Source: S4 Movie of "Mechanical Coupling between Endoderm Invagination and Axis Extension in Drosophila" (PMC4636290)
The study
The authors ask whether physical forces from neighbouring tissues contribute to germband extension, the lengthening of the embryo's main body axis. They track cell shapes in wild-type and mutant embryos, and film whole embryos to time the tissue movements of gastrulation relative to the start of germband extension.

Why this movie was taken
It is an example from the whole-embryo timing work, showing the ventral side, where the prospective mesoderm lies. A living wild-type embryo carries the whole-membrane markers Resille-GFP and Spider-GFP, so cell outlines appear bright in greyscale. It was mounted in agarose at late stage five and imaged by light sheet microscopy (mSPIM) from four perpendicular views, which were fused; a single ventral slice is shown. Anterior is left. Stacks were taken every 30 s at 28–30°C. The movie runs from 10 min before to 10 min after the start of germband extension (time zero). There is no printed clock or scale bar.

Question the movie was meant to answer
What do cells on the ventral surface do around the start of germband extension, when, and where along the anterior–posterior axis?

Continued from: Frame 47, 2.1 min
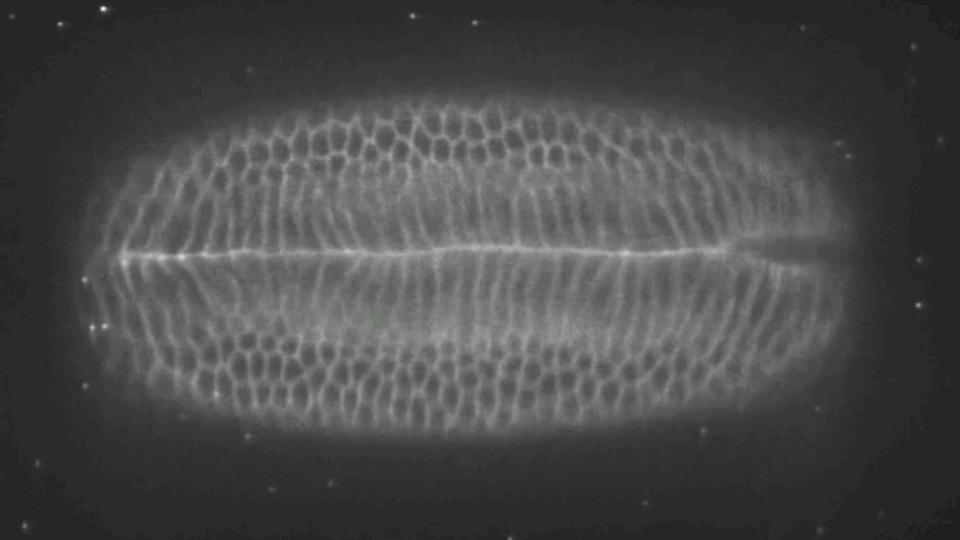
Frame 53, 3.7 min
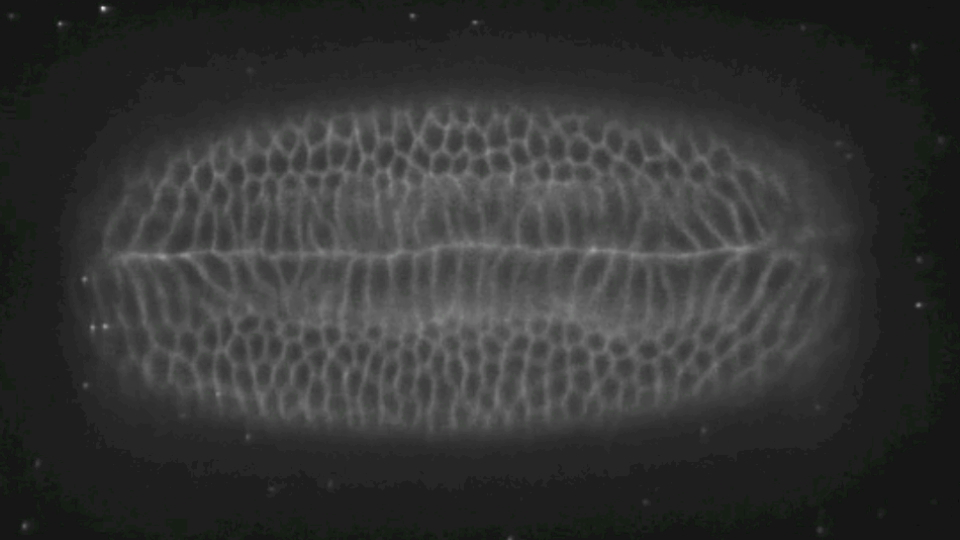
Axial lengthening slows while the ventral furrow becomes almost fully closed. Extension falls from 4 to 6% per minute at the start of this interval to about 3% at its end, mostly because the mid-trunk nearly stops: cells there shift backwards by at most about a quarter of a cell width, and anterior cells stop moving forwards, whereas posterior ectoderm on both flanks still moves back by a little over one cell width. The initial burst is therefore fading from the front, and what persists comes from the rear. That fits recoil of the compressed tissue running out while posterior pull continues, but I can demonstrate no neighbour exchange and cannot separate these causes.

The closure point advances in steady steps, by about 5 to 6% of the embryo's length in all, leaving only a faint notch near the posterior pole. Posterior tissue flow accounts for most of this advance.

Ectoderm keeps filling in over the internalised mesoderm. Polygonal cells on both sides move more than half a cell diameter toward the midline, and the band of long transverse cells between them narrows by roughly a fifth. Those cells may be relaxing or slipping into the closing seam; one slice cannot separate these.

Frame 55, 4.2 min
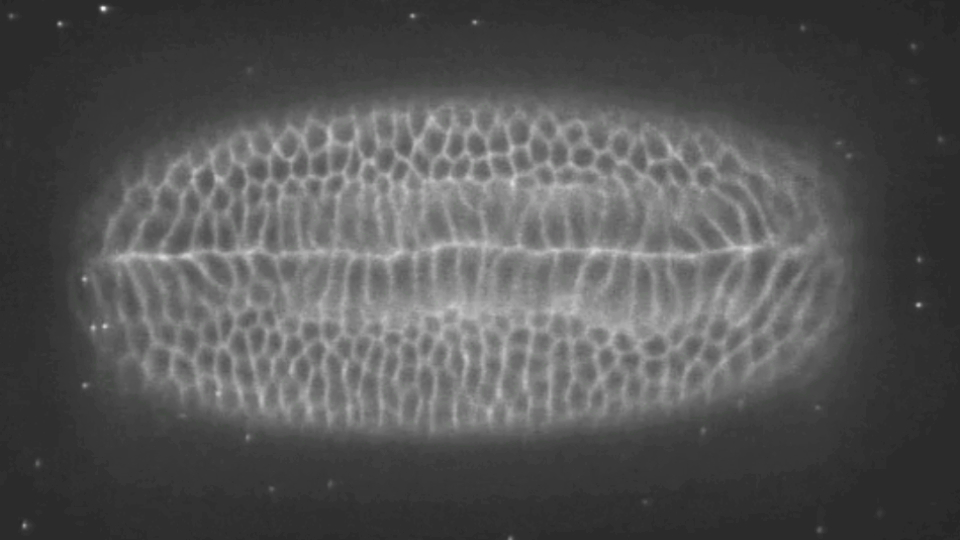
The ectoderm continues to close over the internalised mesoderm, now slowly. In this one stack interval, polygonal cells on both flanks of the trunk move about a fifth to a quarter of a cell diameter toward the midline, narrowing the band of long transverse cells by roughly 5 to 7%. Beside the anterior seam on one flank, some outlines now resolve as compact cells where the band was hazy, so stretched cells there may be relaxing, but tissue rising into the slice would look similar. The posterior notch is little changed.

Axial lengthening is in a lull, at about 3 to 4% per minute, roughly half its rate two minutes earlier. Posterior ectoderm on both flanks, and the seam between them, still move backwards by about a third of a cell width, while mid-trunk and anterior cells barely move. Transverse junctions aligned across several cells stand out on one flank. In other work, myosin II enriched at such junctions shrinks them to drive intercalation, but these markers cannot show myosin, and matched cells keep their neighbours. Overall brightening is not a change in the markers.

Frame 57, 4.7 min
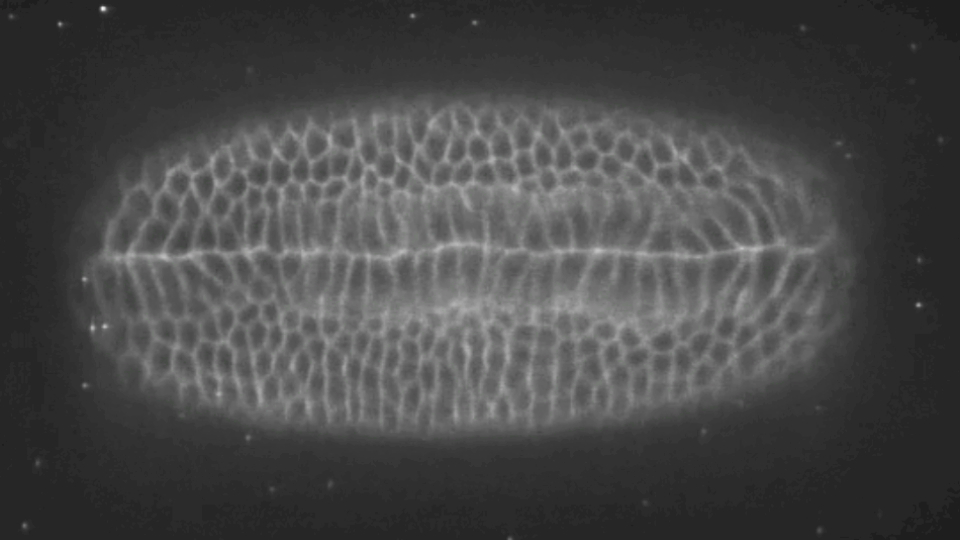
Axial lengthening stays modest, at about 3 to 4% per minute, but begins to spread forwards again while the ectoderm keeps closing over the internalised mesoderm. Matched landmarks in the anterior half of the trunk barely move along the axis, mid-trunk cells shift backwards by up to about a sixth of a cell width, cells and junctions further back by about a third, and those near the posterior pole by up to half. The gradient appears on both flanks and along the seam, which now has little left to close, so uneven furrow closure is an unlikely cause and germband extension the likely one.

Matched ectodermal cells keep their neighbours, so intercalation is not demonstrated. Posterior pull, probably from the invaginating endoderm beyond this view, could contribute, as could intercalation too slow to see in one stack interval.

Polygonal cells on both sides move about a quarter of a cell diameter toward the midline, narrowing the long-cell band by roughly 7%, so transverse convergence has not died away. The posterior seam is now continuous almost to the pole, closing most of the remaining notch.

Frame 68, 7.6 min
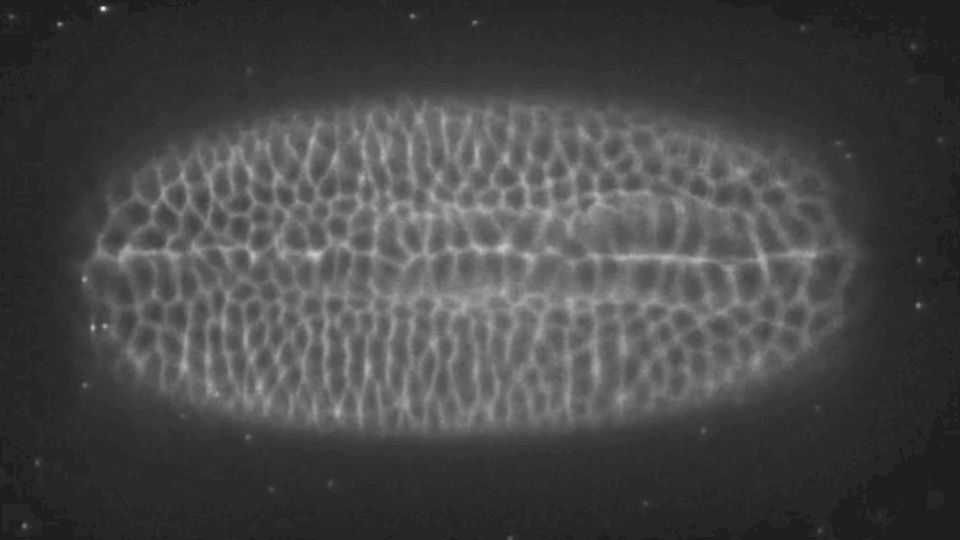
The germband accelerates again: extension rises from about 3 to 4% to between 5 and 6% per minute, close to its rate shortly after onset, while transverse stretching relaxes from the anterior. Transverse junctions meeting the posterior seam move roughly two cell widths toward the pole, with much of this after 6.3 min. Mid-trunk ectoderm is carried back by about one to one and a half, a kink in the seam at anterior mid-trunk barely moves until near the end, and anterior cells stay almost fixed. The tissue has by now grown well past its length before the mesoderm contracted, so this second rise cannot be recovery from compression. Posterior endoderm invagination probably pulls and intercalation probably contributes, but I cannot follow a clear neighbour exchange.

The long cells beside the seam shorten across the embryo. Anteriorly many become compact and polygonal while staying at the surface, so relaxation now looks likelier than my alternative of slipping into the seam. Forming largely one row per side, they are probably mesectoderm, which meets at the midline in other studies. Posteriorly, a hazy group remains long, bounded by an arc of ectoderm on one flank, so relaxation lags there.

The anterior and mid-trunk seam becomes fainter and more jagged, probably as opposing cells form ordinary junctions.

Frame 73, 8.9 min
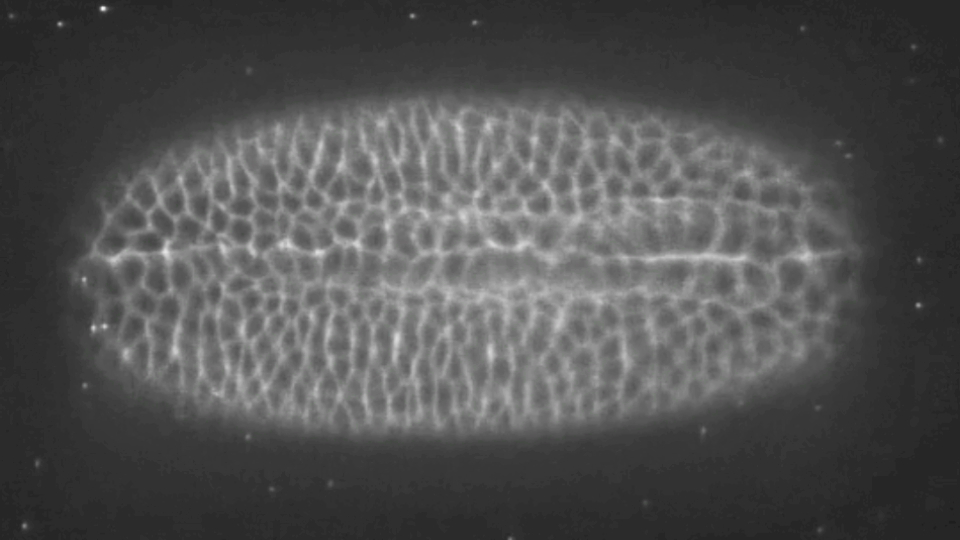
Germband extension continues at about 6% per minute, with backward flow strongest at the rear and still clear through mid-trunk. A bright seam point there moves posteriorly by about one cell width, while transverse junctions meeting the posterior seam move one and a half to nearly two. Anterior seam landmarks show little consistent displacement. Tissue between them must therefore lengthen along the axis. Posterior endoderm invagination probably still pulls, with myosin-driven intercalation contributing, but I cannot follow a neighbour exchange that would separate them.

The long midline cells, probably mesectoderm, keep shortening across the embryo. Their posterior group remains longest and haziest, but the ectodermal arc bounding it flattens toward the midline and is carried backwards. Relaxation is thus reaching the posterior trunk, perhaps helped by axial stretching as the mesoderm's transverse pull declines. Mid-trunk outlines have blurred, probably because these cells sit at a slightly different depth in the slice, so their shapes are less certain there.

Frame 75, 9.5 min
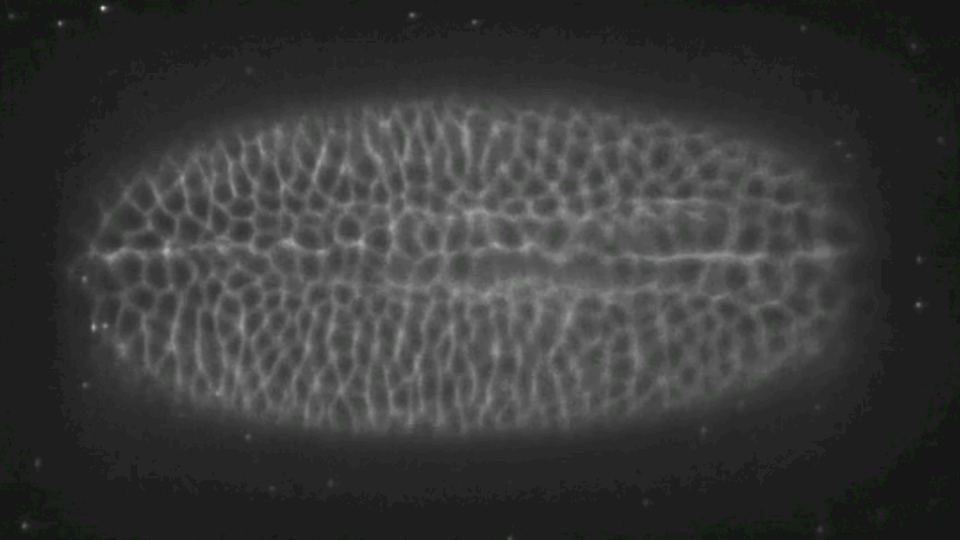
The germband keeps lengthening, with posterior tissue still flowing backwards at about its previous rate. A transverse junction meeting the posterior seam moves roughly two-thirds of a cell width in this stack interval. Ectodermal junctions behind mid-trunk move about a third on both flanks, the mid-trunk seam point about a fifth, and anterior landmarks almost nothing. This smooth gradient means the intervening tissue is stretching along the axis, by between 5 and 6% per minute, as steadily as in the preceding stacks. Matched mid-trunk cells keep their neighbours, so posterior endoderm pull and slow intercalation both remain plausible.

Several probable mesectoderm cells beside the mid-trunk seam now show rounder, clearer outlines. Since the same cells reappear in place, this supports my reading of the blur as a depth effect and fits continuing relaxation. A hazy stretch persists on one flank and toward the rear, where shape recovery still lags. The general dimming, shared with the background, is not marker loss.

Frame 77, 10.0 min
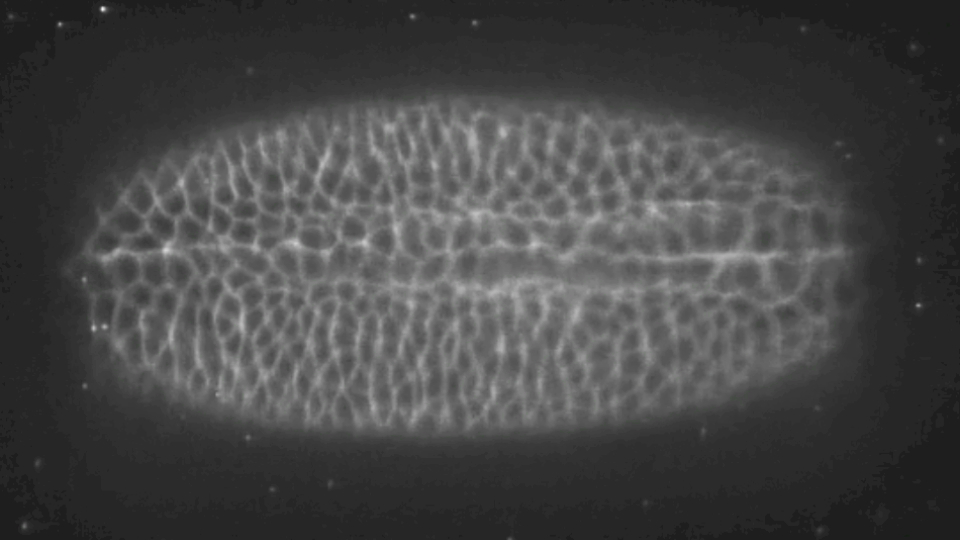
The germband is still extending, and this last stack interval shows the axial gradient clearly. Anterior seam landmarks stay nearly fixed, the mid-trunk seam point moves backwards by a quarter to a third of a cell width, and junctions meeting the posterior seam move half to two-thirds. Extension holds steady at 4 to 5% per minute or slightly more. Ectoderm on both flanks also moves slightly toward the midline, so the tissue converges as it lengthens. Matched cells keep their neighbours, leaving the shares of posterior endoderm pull and intercalation unresolved.

On one side of the posterior seam, the haze now resolves into broad, rounded cells, probably mesectoderm. This fits relaxation reaching the rear, although tissue rising into the slice may help. A hazy mid-trunk stretch remains on the other side.

Overall, mesoderm constriction begins about six minutes before extension, shortens the trunk along its axis as well as across it, and invaginates from the anterior around onset. Lengthening then comes in two bouts: a burst at 1 to 2 min, during strong transverse pull, which roughly restores the lost length, and, after a lull near 4 min, a second rise that is sustained to the end as the transverse stretch relaxes. The timing lets mesoderm contribute to the first bout, partly by releasing compression, but suggests that it does not sustain the second.

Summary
The prospective mesoderm shrinks its apices and folds inward, and its junctions pull on neighbouring cells. In other work, Twist and Snail drive this through Fog, Rho1 and myosin, none of which is visible here. Nearly all cells first in view are probably mesoderm; the ectoderm starts at the margins. Until about -7 min the sheet holds its shape. Its two sides begin to approach weakly in the anterior by about -6 min and along the whole trunk by -5 min. Midline apices shrink first anteriorly, then near the posterior end, then in mid-trunk, where a constricted strip is complete by about -2.4 min. Meanwhile both ends move inward and the trunk shortens by nearly a tenth along its axis. A furrow closes from the anterior, reaching mid-trunk by 0.3 min. Posterior mesoderm buckles at about 1.3 min and its groove is nearly sealed by 4.7 min.

Axial movement reverses between about -0.8 and 0.3 min. The trunk then lengthens in a burst of 5 to 7% per minute at 1 to 2 min, regaining about its original length; it slows to 3 to 4% near 4 min and recovers to 5 to 6% from about 7 min. Posterior tissue flows backwards throughout, while the anterior end moves forwards only during the burst. Cells beside the furrow, mostly marginal mesoderm and probable mesectoderm, are stretched transversely; the ectoderm moves in behind them with little stretch. From about 4 min midline cells become compact from the anterior, with a hazy mid-trunk stretch remaining at 10 min.

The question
The movie answers what, when and where clearly at tissue level. Ventral cells constrict before time zero (from about -6 min, strongly from -4.7 to -1.8 min), invaginate around it (-0.8 to 1.3 min) and are sealed over by about 4.7 min. Constriction appears early at both ends, anterior first; furrow closure runs anterior to posterior, with the posterior trunk last. Approach of the two sides is fastest just before zero anteriorly and at about 1 to 2 min posteriorly. The surface shortens along the axis until just before zero and lengthens after it.

It answers the force question only partly. Mesoderm contraction compresses the future germband along the axis, and the first burst of lengthening coincides with its internalisation, so release of that compression could contribute. The later, sustained extension takes the tissue well past its original length while transverse stretch relaxes, so it probably needs another source. One slice cannot show depth, tension or the posterior endoderm, and I could demonstrate no neighbour exchange.

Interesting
1. Axial lengthening comes in two bouts with a lull near 4 min. The first may be recoil of tissue squeezed by the mesoderm, the second posterior pull plus intercalation, or a single process may simply be modulated. The timing is fairly certain in this one embryo, the causes are not. Compare mutants lacking mesoderm invagination (*twist*) with ones lacking endoderm invagination, using the same axial measure.

2. Stretch stops abruptly: at 4.2 min long midline cells border compact ectoderm. Mesectoderm may be softer, or simply closest to the pull. The contrast is fairly certain, its cause is not. Test with a *single-minded* reporter, laser ablation on each side and tracking in curved surface layers.

3. At 10 min, bright lengthwise lines partly border the midline cells, in mid-trunk on one flank and posteriorly on the other. They could be a contractile boundary that helps these cells stay together, or a depth step with overlapping membrane. Confidence is low. Image myosin and junctions in cross-section, then cut the boundary.

4. Posterior mesoderm goes from a dense band of constricted apices (0.8 min) to an open groove (1.3 min) in one stack interval, unlike the progressive anterior closure. It may buckle as a group past a threshold, as a bistable sheet would (PMC8896829), or curvature near the pole may delay closure. The difference is moderately certain in this one embryo. Test with faster volumetric imaging of several embryos and local optogenetic inhibition of Rho1.

